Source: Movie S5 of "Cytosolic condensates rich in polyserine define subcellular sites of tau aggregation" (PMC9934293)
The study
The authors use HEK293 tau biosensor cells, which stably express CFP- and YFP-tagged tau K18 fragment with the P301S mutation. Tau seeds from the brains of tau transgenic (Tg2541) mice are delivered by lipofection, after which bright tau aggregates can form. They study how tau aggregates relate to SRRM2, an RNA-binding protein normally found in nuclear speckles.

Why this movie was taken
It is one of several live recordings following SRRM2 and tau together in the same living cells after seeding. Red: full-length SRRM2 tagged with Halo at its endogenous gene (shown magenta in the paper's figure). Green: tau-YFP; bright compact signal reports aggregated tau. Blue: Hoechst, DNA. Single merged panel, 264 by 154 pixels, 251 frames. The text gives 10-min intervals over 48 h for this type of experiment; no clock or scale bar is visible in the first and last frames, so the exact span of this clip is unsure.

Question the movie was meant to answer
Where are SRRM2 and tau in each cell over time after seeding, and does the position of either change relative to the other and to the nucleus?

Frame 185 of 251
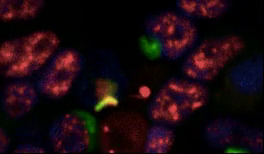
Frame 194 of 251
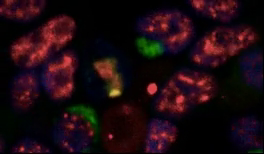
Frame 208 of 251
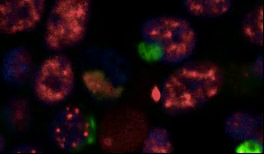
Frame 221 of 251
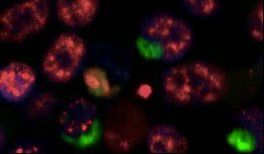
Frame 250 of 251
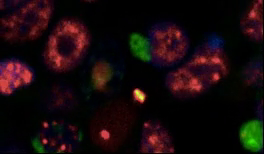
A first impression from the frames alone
The SRRM2 body becomes pointed and faceted before tau-YFP is visible in it, then a tau band forms along its middle. Frames show the body near-spherical for most of frames 107-164, lemon-shaped by 207-208, a rhomboid with two sharp tips at 228, angular with tau on one edge at 235, and a short straight-sided rod with a tau core flanked by SRRM2 at 242-250. A fluid droplet should stay round, so sharp tips and flat sides suggest internal order or solidity. My inference is that fibrils too dilute to see nucleated inside, stretched the droplet as in a tactoid (a spindle-shaped droplet of aligned filaments), and tau-YFP then accumulated on them. The shape change may thus be an earlier sign of templating than tau brightness. It partly re-rounds near 221, so it was not yet rigid then, or it turned.

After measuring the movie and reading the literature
Protein droplet turns angular before tau appears
In one droplet of the protein SRRM2, a stretched and pointed shape came before visible tau, but in the one other droplet that could be followed the same way tau filled it while it stayed round, so why the first one changed shape is not known.

The decisive tests of the proposed cause (FRAP, 3D, polarization, matched tau-negative bodies) cannot be made from these files, and the one available repeat went against shape as a general precursor. Of two large SRRM2 bodies followed through tau onset, one was angular first (this one) and one was round (Movie S1).

The body appears after a neighbouring cell divides (frames 79-93), so it is probably a mitotic granule that persisted. It is near-round to 194 (median aspect ratio about 1.15), elongated at 195-211 (1.45), round again at 220-221 (1.05) and angular at 222-232 (1.66). Visible tau rises only from 233. Four thresholds agree. Tau starts at an edge and becomes a narrow band with SRRM2 on both sides. The observation therefore stands, for one body.

The tactoid reading is not supported. In S1, tau appears from 146 while the body stays at 1.02-1.17, even with an internal tau band. Here the elongation vanished before the angular stage. Before tau was visible, the S1 body was also briefly lobed or tipped as droplets joined it, and then rounded. The tau-unlabelled speckle in S2 reached 1.43 and returned.

My preferred cause, joining material or mechanical pull on a viscous body, is inference too. In favour are strands near the body, a left halo followed by a left lobe, and a rise in area at 221-222. Against it, removing thin spikes leaves an aspect ratio of 1.52, joins in S1 relax faster and stay smooth, and no pulling structure is visible. Hardening without tau order explains the lasting corners about as naturally. Rotation of a slab remains possible in one plane.

Limits matter. Red is saturated, diffuse tau is nearly black so a low level before 233 could be missed, and the clock is unverified. Too few other tau-low bodies in this movie were measurable to tell whether angular bodies occur without tau.

Fig. 4D, for this movie, shows no tau-cored rod in its five stills; Fig. 4C shows near-round granules gathering tau; Fig. S3 concerns PNN bodies and tau area. The text found describes mitotic granules as round and fusing. The nearest later paper opened, PMC12926022, reports non-spherical purified polyserine assemblies that speed tau fibrillization. What is left as new is one timed example in a living cell. Scoring angular and round bodies in the original seeded and unseeded recordings would test whether shape predicts tau.

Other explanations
1. Hidden aligned tau fibrils stretch the droplet (tactoid), about 7%. For: elongation first, two tips, straight tau band later, low-tau display floor. Against: S1 stays round even with an internal tau band; re-rounding at 220-221; tau starts at an edge; flat green to 232.

2. Hardening or arrested joining of the SRRM2 body without tau order, about 25%. For: angular outline lasts about 10 frames after an area rise, unlike the quickly relaxing S1 joins; purified polyserine is non-spherical. Against: rounded at 220-221. Can combine with the best explanation.

3. Rotating slab, focus or projection, about 15%. For: AR 1.77, 1.52, 1.29 at 233-235 and a wider view at 246 than 242. Against: pointed outline persists 222-230.

4. Threshold or video artefact, about 3%. Against: same result at four thresholds.

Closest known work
Nearest opened: PMC9934293 (source, passages and figures): tau accumulates at persisting MIGs and speckles. Same process; it does not mention angular shape before tau in what I read.

PMC12926022 (opened, passages): purified polyserine forms non-spherical assemblies, binds tau, speeds fibrillization. Differs: in vitro, no shape-then-tau timing.

PMC13524881 (opened, passages): oxidized tau is less liquid and SRRM2 joins cytoplasmic tau speckles. Differs: no shape precursor in the passages read.

Abstracts only: PMC7591495 (amyloid tactoids deformed by flow, in vitro), PMC10191439 (stress granules in cells are non-spherical), PMC8924231 (ageing versus coalescence sets condensate shape), PMC10533390 and PMC12060974 (fibrils start at condensate interfaces).

Left as new: one timed example of an angular SRRM2 body preceding visible tau.

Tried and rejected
- First tracker jumped to nuclei; replaced by anchored tracking.
- Search for hidden tau before 233: nothing above the red lookup colour. The same measure detects tau at 233 onward and in S1.
- Strands as the whole explanation: rejected, AR stays 1.52 after opening.
- Radial-shell strand measure: contaminated by nuclei.
- Census of other low-tau bodies in this movie: only 5 detections, median AR 1.08, too few to be a control. In S1, 113 detections of a few bodies: 10% exceed AR 1.5; low-circularity cases viewed include joining droplets, not shown to be faceted.
- Grey spike tips as early tau: unreliable colour in compressed video.
- S1 frames 152 and 155 (AR above 2) merge with a nucleus, and 162-163 track something else; excluded.

